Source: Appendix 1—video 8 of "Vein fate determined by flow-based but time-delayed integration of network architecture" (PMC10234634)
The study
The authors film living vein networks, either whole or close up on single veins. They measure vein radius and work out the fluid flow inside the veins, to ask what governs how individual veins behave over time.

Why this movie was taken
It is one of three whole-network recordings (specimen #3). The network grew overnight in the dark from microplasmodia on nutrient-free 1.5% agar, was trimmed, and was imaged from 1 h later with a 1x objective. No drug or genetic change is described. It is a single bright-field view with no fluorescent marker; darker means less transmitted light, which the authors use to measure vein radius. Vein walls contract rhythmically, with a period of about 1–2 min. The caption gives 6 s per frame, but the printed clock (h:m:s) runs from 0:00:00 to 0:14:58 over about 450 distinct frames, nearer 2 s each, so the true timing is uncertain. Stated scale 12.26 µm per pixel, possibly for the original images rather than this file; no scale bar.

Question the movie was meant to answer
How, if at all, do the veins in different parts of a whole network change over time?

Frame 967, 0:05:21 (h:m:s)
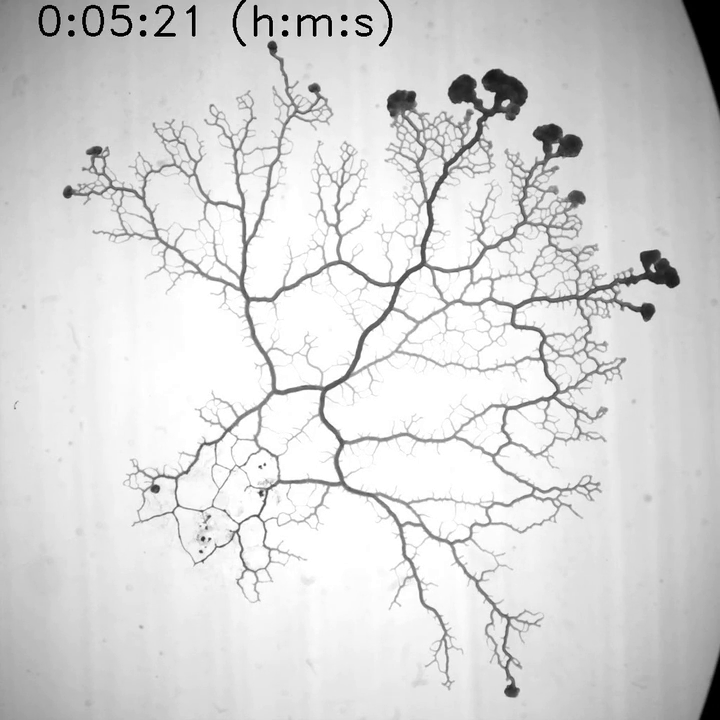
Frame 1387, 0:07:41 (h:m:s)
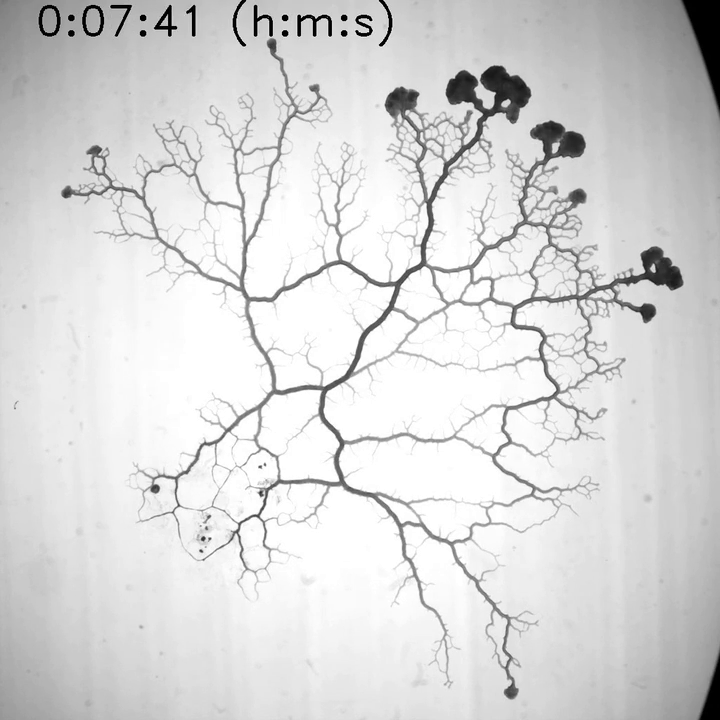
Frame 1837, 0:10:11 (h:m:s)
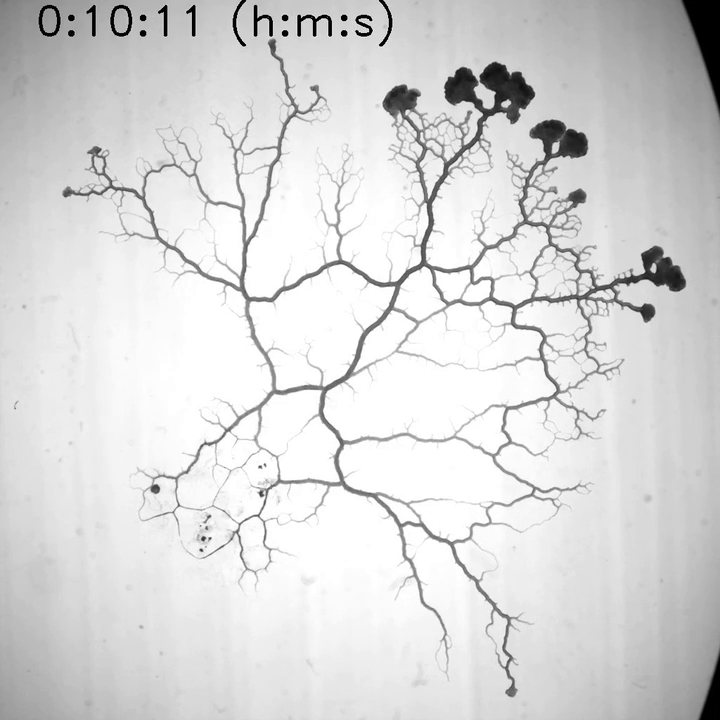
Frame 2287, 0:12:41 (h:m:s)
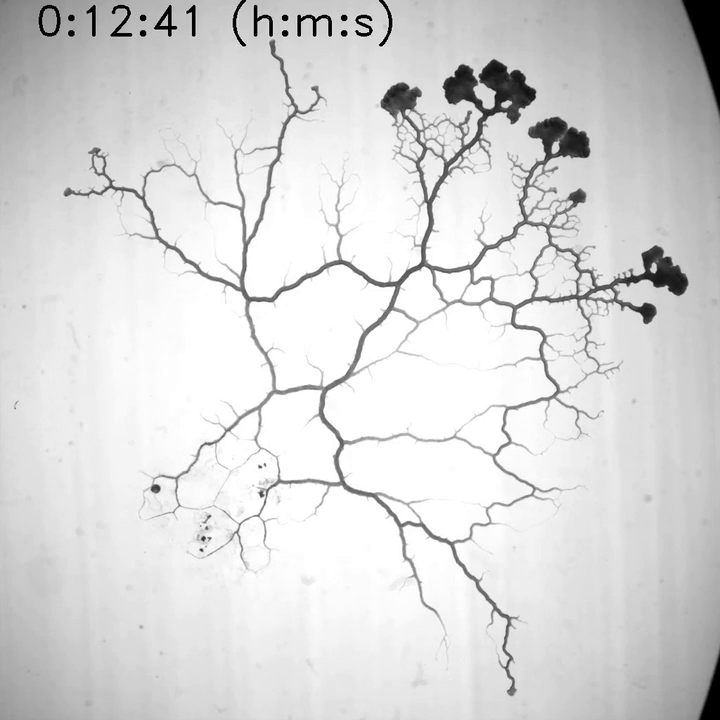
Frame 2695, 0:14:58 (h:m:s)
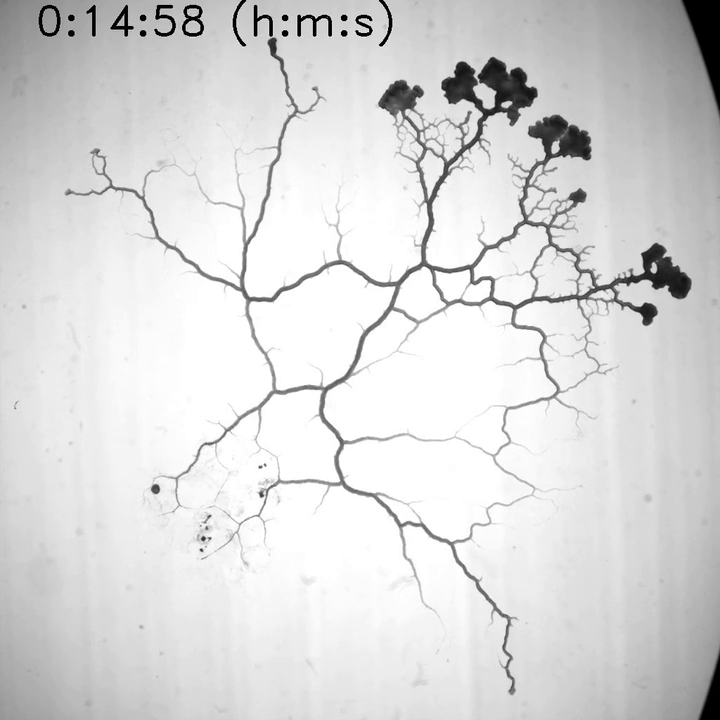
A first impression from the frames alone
A cross-link goes most of the way to pruning, then is rescued, dips and is rescued again. Seen: the short link has paled strongly by frames 967-1155 and is thick again by about 1771-1837. It is thinner around 2233-2387 and thick again by 2541-2618. Each swing spans several contraction pulses, so it is not pulse phase. The neighbouring step-shaped loop thickens earlier (about 1386-1463), before the link recovers. Most fine veins elsewhere only decline, so this vein shows that shrinking can be reversed. Inference: the wall may adapt to flow with a delay, so a bridging vein whose pressure drop keeps changing would overshoot and undershoot. Alternatively, two supply routes to the right-hand lobes may take turns. The loop thickening before the link hints that widening is recruited from the lobe side back toward the trunk.

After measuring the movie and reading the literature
Linking slime-mold veins shrink, then recover twice
In one slime-mold network, a small set of veins joining two lobes thinned by roughly a tenth to a third, thickened again, dipped slightly and thickened once more; calculated flow often rose at the same time, but whether flow caused it is untested.

What is untested comes first. Whether flow caused these recoveries cannot be decided here: flow was calculated from the same images as the radii, no particles were tracked, and nothing was perturbed. Everything beyond a single dip-and-rise rests on one cluster in one movie.

In this starving network most fine veins vanish, but a small bridge between the upper trunk and the right-hand lobe behaves differently. I measured it with straightened line profiles and absorbance per length along the skeleton. All 6 of 6 cluster segments thinned, recovered by about 60 min and thickened again by 80-90 min; the dip between reached 10% in only 2 of 6 (minutes assume 6 s per image). The link's radius fell 21%, rose 28%, fell 11% and rose 20%, with pulses of about 3%. The step-shaped detour recovered about 9 min earlier. Drift and background are too small to matter. Across 315 segments, 28 dipped and rose by at least 25%, and the six deepest valid cases are all in this cluster. The link never came near disappearing.

Why did it recover? In calculated flow, 6 of 7 widening episodes in three veins coincided with a flow peak even with geometry frozen; the step's last widening did not. Shear correlated with widening rate in link, step and horizontal vein (0.52, 0.54, 0.77). Several results go the other way. Widening did not lag flow and if anything preceded it slightly in the link, link shear was high at 30-45 min without recovery, and lobe and descending veins agreed weakly. Flow-driven adaptation stays my first choice at 50%, with passive regional filling at 25%. I find no support for overshoot, alternating routes or a lobe-to-trunk wave, though smoothing limits the first test.

One lead concerns contraction timing. At both link recoveries the phase term rose while contraction amplitude stayed flat. But the lobes were also out of phase at 63-69 min, when the link thinned, and phase alone predicts widening poorly. I give this 15%.

The paper already describes stable veins whose radius and shear circle each other and plots a larger dip-and-recovery in specimen #1. Its specimen #3 figures do not show this episode. Dip-and-rise veins occur in both other whole networks. I judge this a real, clear new example of known behaviour.

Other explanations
1) Passive regional filling or tonus instead of wall adaptation: about 25%. For: neighbours rise together at about 60 and 85 min, and widening does not lag flow. Against: the step rises alone at about 45 min and the trunk follows another course. Bright field cannot separate distension from wall remodelling.

2) Overshoot from delayed sensing (first reader): about 10%. No positive delay found, but 2-min smoothing cannot exclude the paper's roughly 2-min delay.

3) Two supply routes taking turns: about 5%. Link and step both rise at about 56 min and again at 80-86 min. A formal anti-correlation test was not run.

4) Recruitment spreading from lobe to trunk: about 5%. Half recovery is 55.2 min in lobe-side E1191, 52.2 min in trunk-side feeder 1026 and 54.5-55.3 min in the link. Only the step's lead is real.

5) Imaging artefact: under 2%. The remainder is unassigned.

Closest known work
PMC10234634 (source; the only paper opened) is nearest. Same: reversible radius swings linked to shear in stable veins, competition of parallel veins by R/Rnet. Left as new: this particular bridge with two recoveries, the step's lead of about 9 min, and an untested lead on contraction timing.

Abstracts only, not opened: PMC3935870 (algorithm with fluctuating input/output, tube diameter following flux; no observed vein recovery); PMC7810851 (Physarum network remodelling and fusion); PMC4401640 and PMC3795766 (animal vessel regression linked to flow). Searches: checks. Key Physarum papers outside this open index could not be checked.

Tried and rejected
- First traces of lower trunk, diagonal and lower-left route strayed onto neighbours; dropped for skeleton segments.
- First census of the other movies ran out of memory; rerun at half sampling.
- Other volume-balance rules weakened the link's flow-widening correlation (0.40 with fans, 0.47 proportional).
- Step lag of -10 min lies at the search edge and is not interpreted.
- Amplitude alone against widening: 0.27, 0.54, 0.28; phase alone: 0.25, 0.00, 0.23. Neither explains widening by itself.
- Overshoot, alternating routes and a lobe-to-trunk wave were considered and not supported.
- Not run, tool budget spent: phase analysis and double-recovery count in specimens #1 and #2; formal anti-correlation of routes; close-up movies (no whole network).

